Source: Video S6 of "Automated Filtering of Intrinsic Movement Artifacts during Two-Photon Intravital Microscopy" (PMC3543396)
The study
The authors image nervous tissues of living, isoflurane-anaesthetised mice by two-photon microscopy and test an ImageJ macro that scores each frame against a reference and discards frames corrupted by body movement.

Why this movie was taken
To compare processing options on one recording. Spinal cord of a Thy1-CFP x LysM-eGFP mouse; injury state not stated. Blue: CFP in axons. Green: eGFP from LysM (normally myeloid cells; the paper does not specify). Red: QDot705 injected into the blood, marking vessels, used as the reference channel. Upper left: original. Upper right: 2x3-neighbors filter (in each group of neighbouring frames the most dissimilar one is dropped; run twice). Lower left: maximum intensity projection, no filtering. Lower right: projection after the 2x3-neighbors filter. Printed clocks in all but the original panel differ slightly and run from about 1 s to about 89 s. Scale bar 50 µm.

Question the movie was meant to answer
How do filtering and maximum intensity projection, alone or together, change the appearance and steadiness of the recorded structures?

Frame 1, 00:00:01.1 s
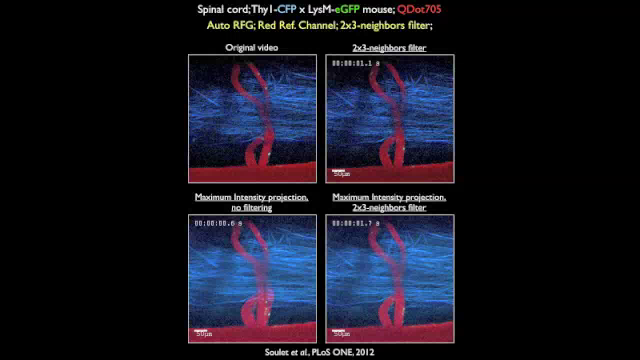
This is the surface of a living mouse spinal cord, with axons, blood vessels and probably myeloid cells sharing a tissue that never holds quite still. CFP fills Thy1-expressing axons, which run in parallel bundles alongside the large vessel, as expected for long tracts of the dorsal white matter; that vessel is probably the dorsal median vein. Smaller vessels cross the tract and join it, probably draining blood into it, though flow direction cannot be read here. QDot705 stays within sharply bounded vessels, so no gross leak is evident. The few bright spots along the branches are probably LysM-eGFP cells, likely neutrophils or monocytes; one frame cannot say whether they are adhering, crawling or flowing.

Breathing and heartbeat normally push the cord about even under anaesthesia, and the experiment asks whether discarding displaced frames recovers stable anatomy. The tissue already appears to be moving. In the original, the branches near the large vessel sit to one side of their position in the filtered panel while their far ends match, as expected if the cord shifted partway through a line-by-line scan. The unfiltered projection shows those same branches widened and doubled, because it stacks several tissue positions; the filtered projection keeps single outlines.

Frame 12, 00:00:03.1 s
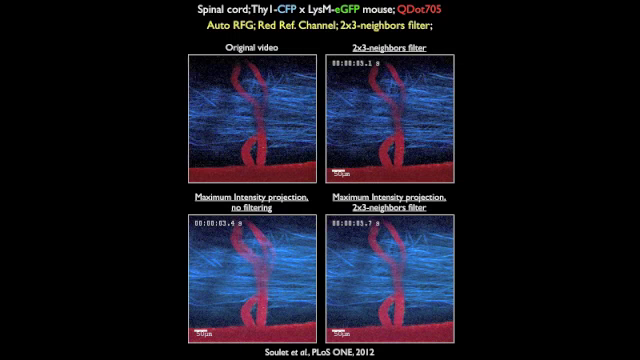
The cord has sprung back: in the original, the branches beside the large vessel have returned to the place they hold in the filtered panel. Such a fast, reversible shift of whole vessels is passive displacement, not vessel remodelling, and breathing is the likeliest driver. The unfiltered projection now doubles the branches farther out, around their fork, while those near the large vessel stay single. This supports the mid-scan explanation: a brief push probably caught the scan at a different line this time. The filtered projection still shows single outlines, so the underlying anatomy looks unchanged.

A probable LysM-eGFP cell travels along the outer wall of the straight near branch. In the filtered panel it moves about 20 µm toward the large vessel between 1.1 and 2.3 s, and the filtered projection draws its path as a short streak. At about 16 µm/s it is far slower than red cells in spinal capillaries, which move at around 1 mm/s (PMC11014502), so it is probably rolling, and the branch probably drains into the large vessel as a venule would. By about 5 s it is gone. The bright cells on the straighter far branch vanish sooner, so they were moving faster or slipped out of the imaged depth.

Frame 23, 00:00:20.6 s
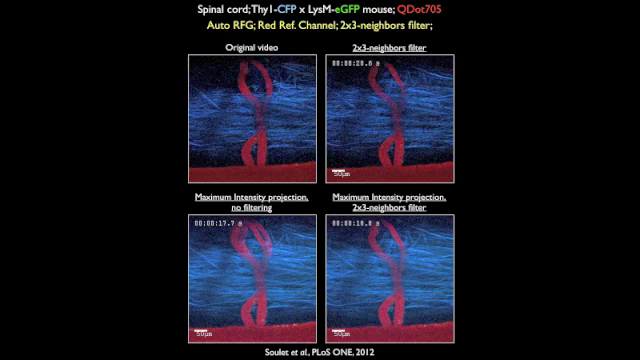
The cord keeps being pushed, and in this view the far branches are caught. In the original they bow sideways by about 30 µm and the CFP axons between them fade, while the near branches and large vessel hold still. The fading hints that the tissue also moved in depth. Earlier pushes fell at the other end: the near loop smeared into a disc in the unfiltered projection at about 6 and 12 s, and at about 16 s the near branches leaned where they meet the large vessel, whose QDot705 signal brightened. The vessels returned to the same place each time, so brief recurring pushes falling at different scan lines, probably breaths, would explain this. The filtered projection keeps single outlines throughout.

Probable LysM-eGFP cells travel down both near branches. One on the outer wall of the curved branch comes about 25 µm closer to the large vessel between 10.3 and 13.1 s, if it is one cell. Others follow on the straight branch. From about 17.7 s bright spots lie along the large vessel's margin, progressively farther from the junction, advancing at roughly 30–35 µm/s if one cell. All these steps run from branch to large vessel and onward, which supports venous drainage, and the slow, wall-bound pace fits rolling leukocytes.

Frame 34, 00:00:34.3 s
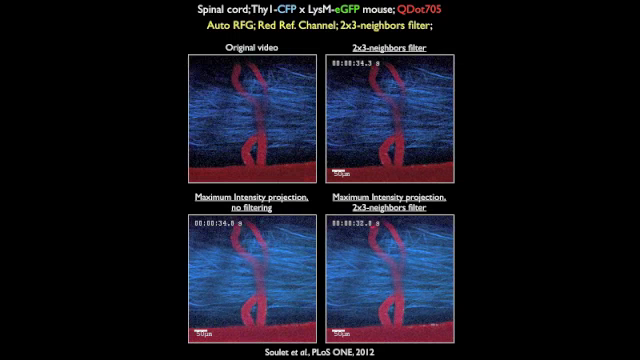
The cord has settled back, and blood-borne cells keep passing through its vessels. In the original, the far branches are back in place by the next view, little more than a second later, and the faded CFP axons between them reappear with nearly the same fibres, so the fading was reversible displacement, not axon damage. Pushes continue: the near loop swings aside by about 30 µm near 26 s while the large vessel's QDot705 signal brightens by roughly a quarter, a sign that the push also moves the tissue through the focal plane. The unfiltered projection smears the near branches, clears, smears the far ones and clears again. That alternation would arise if a recurring breath kept shifting relative to the scan. The filtered projection stays single throughout.

Probable LysM-eGFP cells appear on a far branch, then repeatedly along the outer wall of the straight near branch, and on the large vessel's margin. The far-branch cell at about 26 s shows in the original and the unfiltered projection but not in the filtered panels: that view was displaced, so discarding it loses the passing cell as well as the movement. Between about 30.8 and 32.5 s spots on the large vessel's margin again move away from the junction, by nearly 40 µm. Brief, wall-hugging passages in this repeated order favour rolling down the branches into the large vessel. QDot705 still shows no gross leak.

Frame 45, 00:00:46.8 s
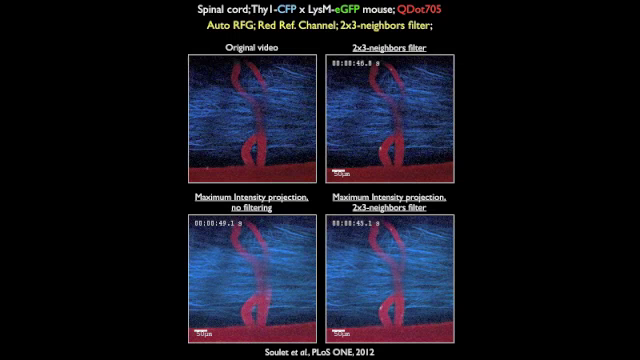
The cord keeps being pushed and recoiling, and several pushes now fall on the near branches. The far fork and the shaft below it first swing aside by about 30 µm and return. The near loop then smears into a solid disc in the unfiltered projection at about 40–43 s, as it did earlier, and at about 46 s the near branches lean by about 30 µm in the original while their loop stays open. The disc is therefore brief displacement rather than dilation or QDot705 leak. The CFP tracts return to their place after each push, but the fibres on view are slowly changing even in the filtered panel, and those on the straight far branch's side have dimmed by roughly a fifth since the start. A slow drift in imaged depth is the likeliest reason.

Probable LysM-eGFP cells pass along the outer wall of the straight near branch, then one appears on the outer wall of the curved branch and shifts only a few micrometres in about half a second, slower than the earlier cells. Such lingering wall contact favours rolling. Others appear on a far branch, first nearer the fork and then farther out. If that were one cell, it would run against the drainage seen in the near branches, but two cells are just as plausible. A further spot on the large vessel's margin lies on the other side of the junction; it was probably already travelling in the large vessel, so it does not contradict drainage from the branches.

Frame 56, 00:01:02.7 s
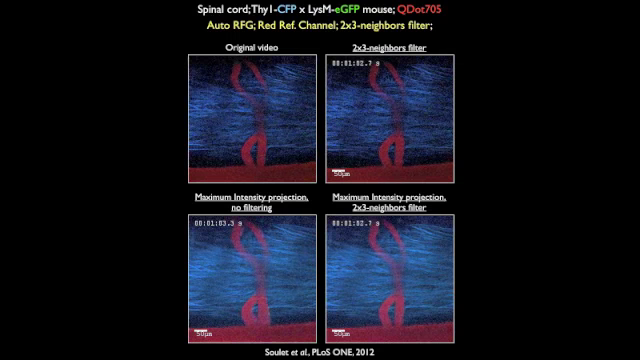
The probable LysM-eGFP cells have moved on or slipped from view, and few or none replace them. Those on the curved near branch, a far branch and the large vessel's margin are gone by about 50 s, and no comparably bright cell is clear in the later views. In the filtered panel the vessel walls hold the same position, so sideways motion does not explain the loss. Depth may: the fibres in the CFP tracts are steadily giving way to others, and the QDot705 signal of the large vessel has fallen by about a fifth since the start, both as expected if the imaged plane is slowly leaving its first level. The lull can therefore mean fewer passages, or walls that carry rolling cells moving out of focus. No cell has visibly accumulated, which argues against growing adhesion on the parts of the walls still in view.

The cord keeps being nudged and recoiling. The shaft and near fork lean by about 30 µm and straighten, then the far branches shift by about 15 µm and return. The unfiltered projection now broadens the near limbs where they meet the large vessel, while the filtered one keeps the loop open. The quick recoil shows that the pushes themselves leave no lasting displacement. QDot705 remains confined to the vessels.

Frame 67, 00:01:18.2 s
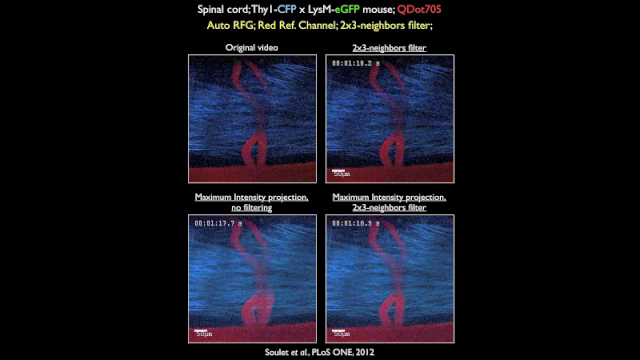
The cord is pushed again, and this push briefly brings an older plane of tissue back into view. At about 71 s the far branches swing aside by about 30 µm in the original, and beside them the oblique CFP fibre seen at the start reappears, displaced with the tissue. In the views just before and after, smoother parallel bundles occupy that place. The fibre had therefore not been lost: the imaged depth has drifted, and the push probably moved the tissue back through the earlier level. In the unfiltered projection the near limbs sharpen, the far branches smear, then the near loop spreads. Filtering keeps both loops open but also removes this glimpse of the earlier plane.

Leukocytes are still passing, so the quiet spell did not mean that traffic had stopped. At about 69 s a probable LysM-eGFP cell appears on the straighter far branch and is gone from there within roughly a second. At about 72 s one lies against the inner wall of the curved near branch and is gone by the next filtered view. The vessels hold position in the filtered panel, so sideways motion does not explain these losses, though depth still could. A single cell would have covered nearly 300 µm at about 80 µm/s, faster than the earlier wall-bound cells, so it was either carried partly in free flow or was a second cell. The order fits drainage toward the large vessel. QDot705 stays confined.

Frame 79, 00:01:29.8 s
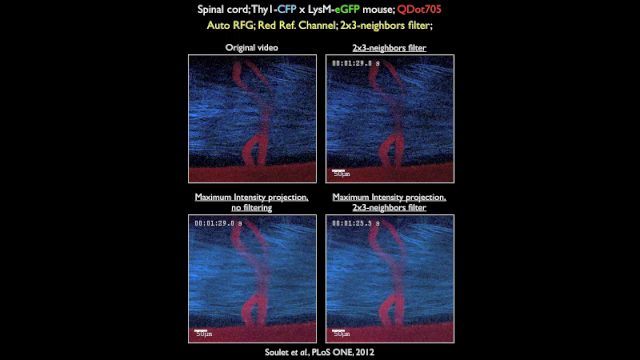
The cord takes another series of pushes and ends the recording in the middle of one. The near limbs first lean aside where they meet the large vessel, at about 80 s, and straighten by the next view, so the spread near loop of the unfiltered projection resolves again into two limbs. At about 86–88 s the far branches swing aside by roughly 25 µm in the original, the axons beside them darken, and the unfiltered projection broadens there and clears. In the last views the far fork and the shaft below it bow by about 30 µm in the original, while the outer ends of the far branches, the near loop's foot and the large vessel keep their places. Displacement of one stretch at a time, always to the same side, still fits brief pushes, probably breaths, caught at different scan lines. Filtering rejects this last push.

No bright LysM-eGFP cell is clear on any vessel wall, only faint specks near noise level, so visible traffic has lapsed again without accumulation. The imaged depth has meanwhile gone on drifting: parallel CFP bundles have replaced most of the opening fibre pattern, and the large vessel's QDot705 signal is about 30% below its starting level. A missing cell is therefore weaker evidence now than at the start. The vessels keep their outlines and QDot705 stays confined, so these 90 seconds show a moving cord with no visible dilation or gross leak; axon stability cannot be judged from one drifting plane.

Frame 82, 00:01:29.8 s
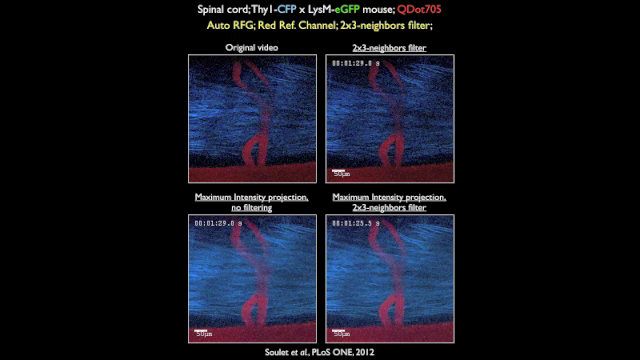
The cord shows no further change: the printed clocks stand still and every vessel and axon bundle is where it was, so the recording appears to be holding its last image. The far fork and shaft are still bowed in the original, but this is not evidence that the tissue stayed displaced. The recoil from this last push was simply not recorded, although earlier pushes had reversed by the next view.

The held view does sum up the comparison. The same cord has a shifted, broadened shaft in the unfiltered projection and a narrower, straighter one in the filtered projection, while the CFP tracts look smoother in both projections than in single frames. Projection therefore strengthens the axon signal but also records body movement, and filtering removes much of that movement. QDot705 remains confined to the vessels and no bright LysM-eGFP cell is evident, so this view adds nothing to the drainage toward the large vessel suggested by the earlier wall tracks, and the passing cells' identity remains open.

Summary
A living spinal cord carries axons and blood vessels on tissue that body movement repeatedly pushes. CFP axons run in parallel, probably in dorsal white matter. Branches containing QDot705 cross them and join a large vessel, probably the dorsal spinal vein, which ascending venules feed (PMC11014502). Brief pushes, probably breaths, displaced one stretch of the vessel network at a time, most by about 30 µm and always to the same side: the near branches at 1 s, the far ones around 20 and 71 s, the near loop at several times, and the far fork and shaft at the end. Earlier pushes reversed by the next view; the last was cut off. Probable LysM-eGFP cells moved along vessel walls, some at 10–35 µm/s, from the near branches toward the large vessel and then away along its margin, which supports venous drainage. They were frequent until about 47 s, rare afterwards, and never visibly accumulated. QDot705 showed no gross leak. Over the 90 seconds the visible CFP fibres changed gradually and the large vessel's signal fell by about 30%, probably because the imaged depth drifted, so axon stability cannot be fully judged.

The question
The movie answers clearly for sideways movement. Filtering alone keeps the fork and near vessels within about 5 µm when the original shifts by about 30 µm, though single images stay noisy. Projection alone smooths the CFP axons but combines tissue positions: near branches double at 1.1 s, far branches in the 20.6 s view, and the near loop spreads in the 78.2 s view. Together they give smooth axons and single vessel outlines, with passing cells still visible at 46.8 s. There is a cost: a bright far-branch cell at about 26 s appears in the original and unfiltered projection but not in the filtered panels. Slow depth drift also survives filtering, because the visible fibres change even in filtered panels. No displacement score or count of discarded frames is shown.

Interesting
First, an oblique fibre near the far branches fades from view as smoother parallel bundles take over, then briefly returns during the push at about 71 s. Drifting depth, with the push passing back through the earlier plane, explains this well (confident); rapid axon remodelling does not. The change is gradual, so a single refocusing step is unlikely. Repeated z-stacks would test this.

Second, probable LysM-eGFP cells hug vessel walls and move far slower than spinal capillary red cells, at about 1 mm/s (PMC11014502). They are probably rolling neutrophils or monocytes (fairly confident of rolling in the near branches, less of cell type); LysM-EGFP labels both, and such cells roll in spinal vessels during experimental autoimmune disease (PMC5865173). Rolling need not mean injury, since leukocytes also roll in the brain-surface venules of sham-operated mice (PMC3610295). The later scarcity could be chance or depth drift. Faster imaging with Ly6G and Ly6C labelling, then P-selectin blockade, would test identity and rolling; line scans would confirm flow direction.

Third, pushes alternate between near and far vessel segments. A breathing rhythm shifting relative to the line scan could cause this (confident about mid-scan distortion, less about breathing). The same authors label motion in another spinal cord recording as breathing. Yet visible pushes come only about once every 3–4 s, slower than the roughly 1 Hz breathing kept in another isoflurane spinal cord study (PMC11014502), so deep anaesthesia or other body movements may contribute. Recording respiration and ECG with line timing, then triggering scans on breathing, would separate these.

